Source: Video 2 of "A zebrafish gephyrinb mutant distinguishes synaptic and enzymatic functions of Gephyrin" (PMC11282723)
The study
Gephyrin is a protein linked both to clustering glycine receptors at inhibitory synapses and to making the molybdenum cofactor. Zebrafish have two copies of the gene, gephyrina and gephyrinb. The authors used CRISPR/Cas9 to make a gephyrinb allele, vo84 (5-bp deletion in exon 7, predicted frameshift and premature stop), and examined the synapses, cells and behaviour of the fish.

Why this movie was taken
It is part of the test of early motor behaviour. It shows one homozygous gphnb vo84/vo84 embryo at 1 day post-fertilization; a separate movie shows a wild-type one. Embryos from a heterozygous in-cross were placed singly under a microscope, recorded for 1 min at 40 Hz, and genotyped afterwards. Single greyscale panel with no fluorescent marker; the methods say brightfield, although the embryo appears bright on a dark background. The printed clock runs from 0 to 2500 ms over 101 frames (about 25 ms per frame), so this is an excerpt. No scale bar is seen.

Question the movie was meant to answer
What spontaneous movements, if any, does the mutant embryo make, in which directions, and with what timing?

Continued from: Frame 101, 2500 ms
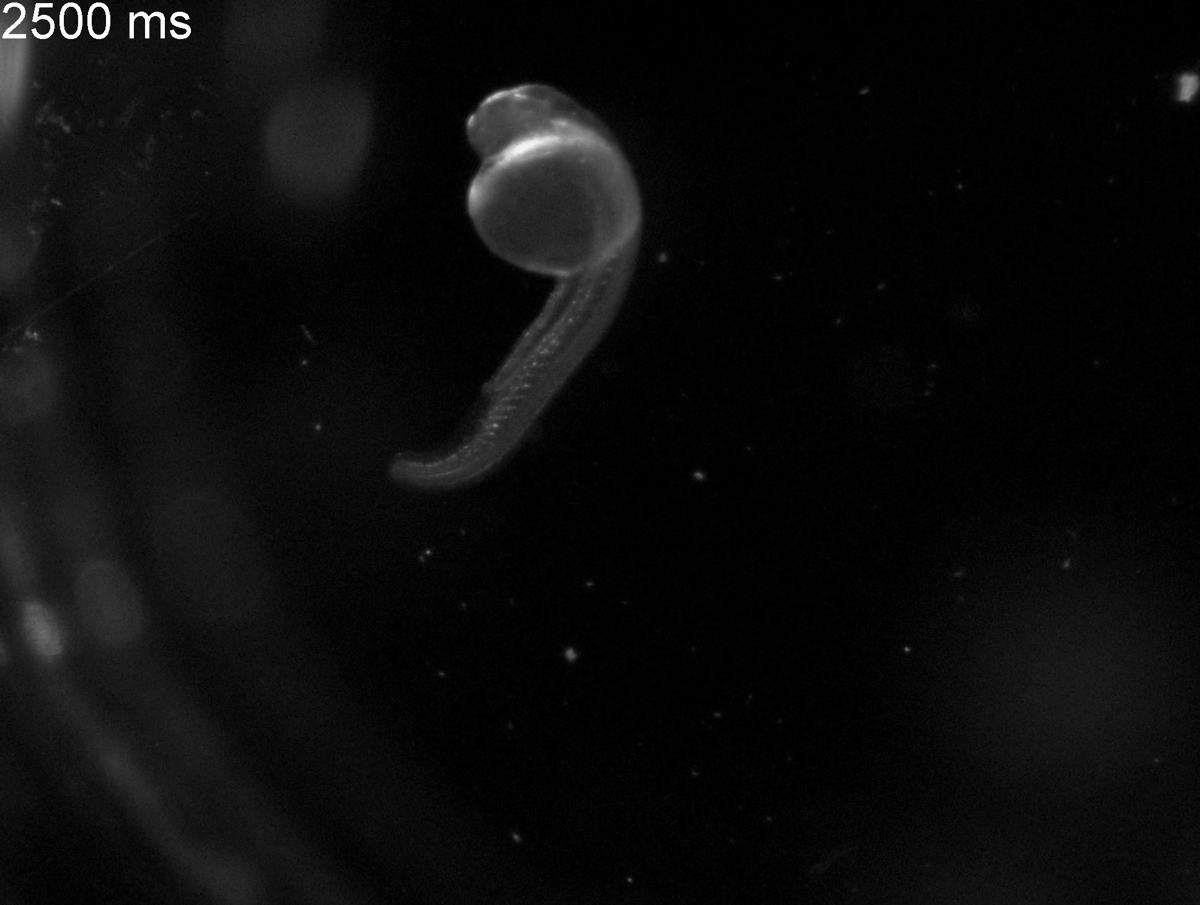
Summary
The mutant's young spinal cord produced one strong movement, probably a spontaneous coil, between two quiet periods. In other work, such coils come from bursts in largely electrically coupled spinal neurons of one side. Glycine released across the midline is not needed for a single coil, but near 24 h it limits how many coils follow one another [PMC8492062].

The embryo rested until about 350 ms. Its head and yolk then rolled and the front of the trunk bent; by 525 ms the tail tip was moving toward the head, and by 575 ms the tail had its own bend. The tail folded over itself by 725 ms, and the body held its full coil at about 875–925 ms.

Release began at about 925–950 ms, in front and tail almost together, and the tail fold opened rapidly from about 1025 ms. Opening then slowed smoothly, probably as recoil of notochord and stretched tissue ran down against water drag. After about 1725 ms the embryo mainly rolled back onto its side, and it was nearly still by 2500 ms. No second burst was visible.

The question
The movie answers partly. This mutant makes one deep coil: onset near 350 ms, peak at 875–925 ms, most uncoiling done by 1725 ms. Frames from 350 to 1100 ms show it best.

The fold at 725–1025 ms fits a one-sided contraction, with no visible accordion-like shortening of both flanks. The contracting flank stays uncertain: the tail lobe looks folded toward the viewer, but the trunk looks as if seen through the yolk, which suggests the opposite. The one-sided bend does not test glycine signalling, because single coils persist without it. The lack of a second or third coil fits working inhibition, but weakly.

The wild-type movie also shows one deep coil without spasm or repeat. It starts near 125 ms, is tightest near 425 ms and reopens from about 450–475 ms. The mutant goes from onset to release in nearly 600 ms against about 325–350 ms, and stays folded longer. With one coil from one embryo each, this may be ordinary variation. Neither excerpt gives coiling rate or left-right alternation.

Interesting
1. The contraction begins at the front and reaches the tail later, but release begins in both almost together. The burst could start rostrally, spread and then stop along the whole cord, or drag could delay only the tail's entry. I am fairly sure of the onset order, less of the release. Calcium imaging of motor neurons along the cord, with body curvature filmed from above, would test it.

2. The mutant's tail fold is nearly still for about 200 ms before release, whereas the wild-type coil only slows at its tightest and reopens sooner. Longer motor bursts, slower muscle relaxation or tail-to-body contact could hold it, or the two embryos may simply differ. Coil durations from many genotyped siblings, with motor neuron recordings, would separate these explanations.

3. The embryo does not regain its starting pose: at 2500 ms the tail leaves the yolk at a different angle from 0 ms. The wild-type embryo also ends turned, by an even larger angle, so this is probably a normal result of a coil rolling a free embryo on the dish rather than a mutant defect. Residual muscle tone could still add to it. Longer two-angle recordings, with and without a muscle-contraction blocker after the coil, could distinguish them.

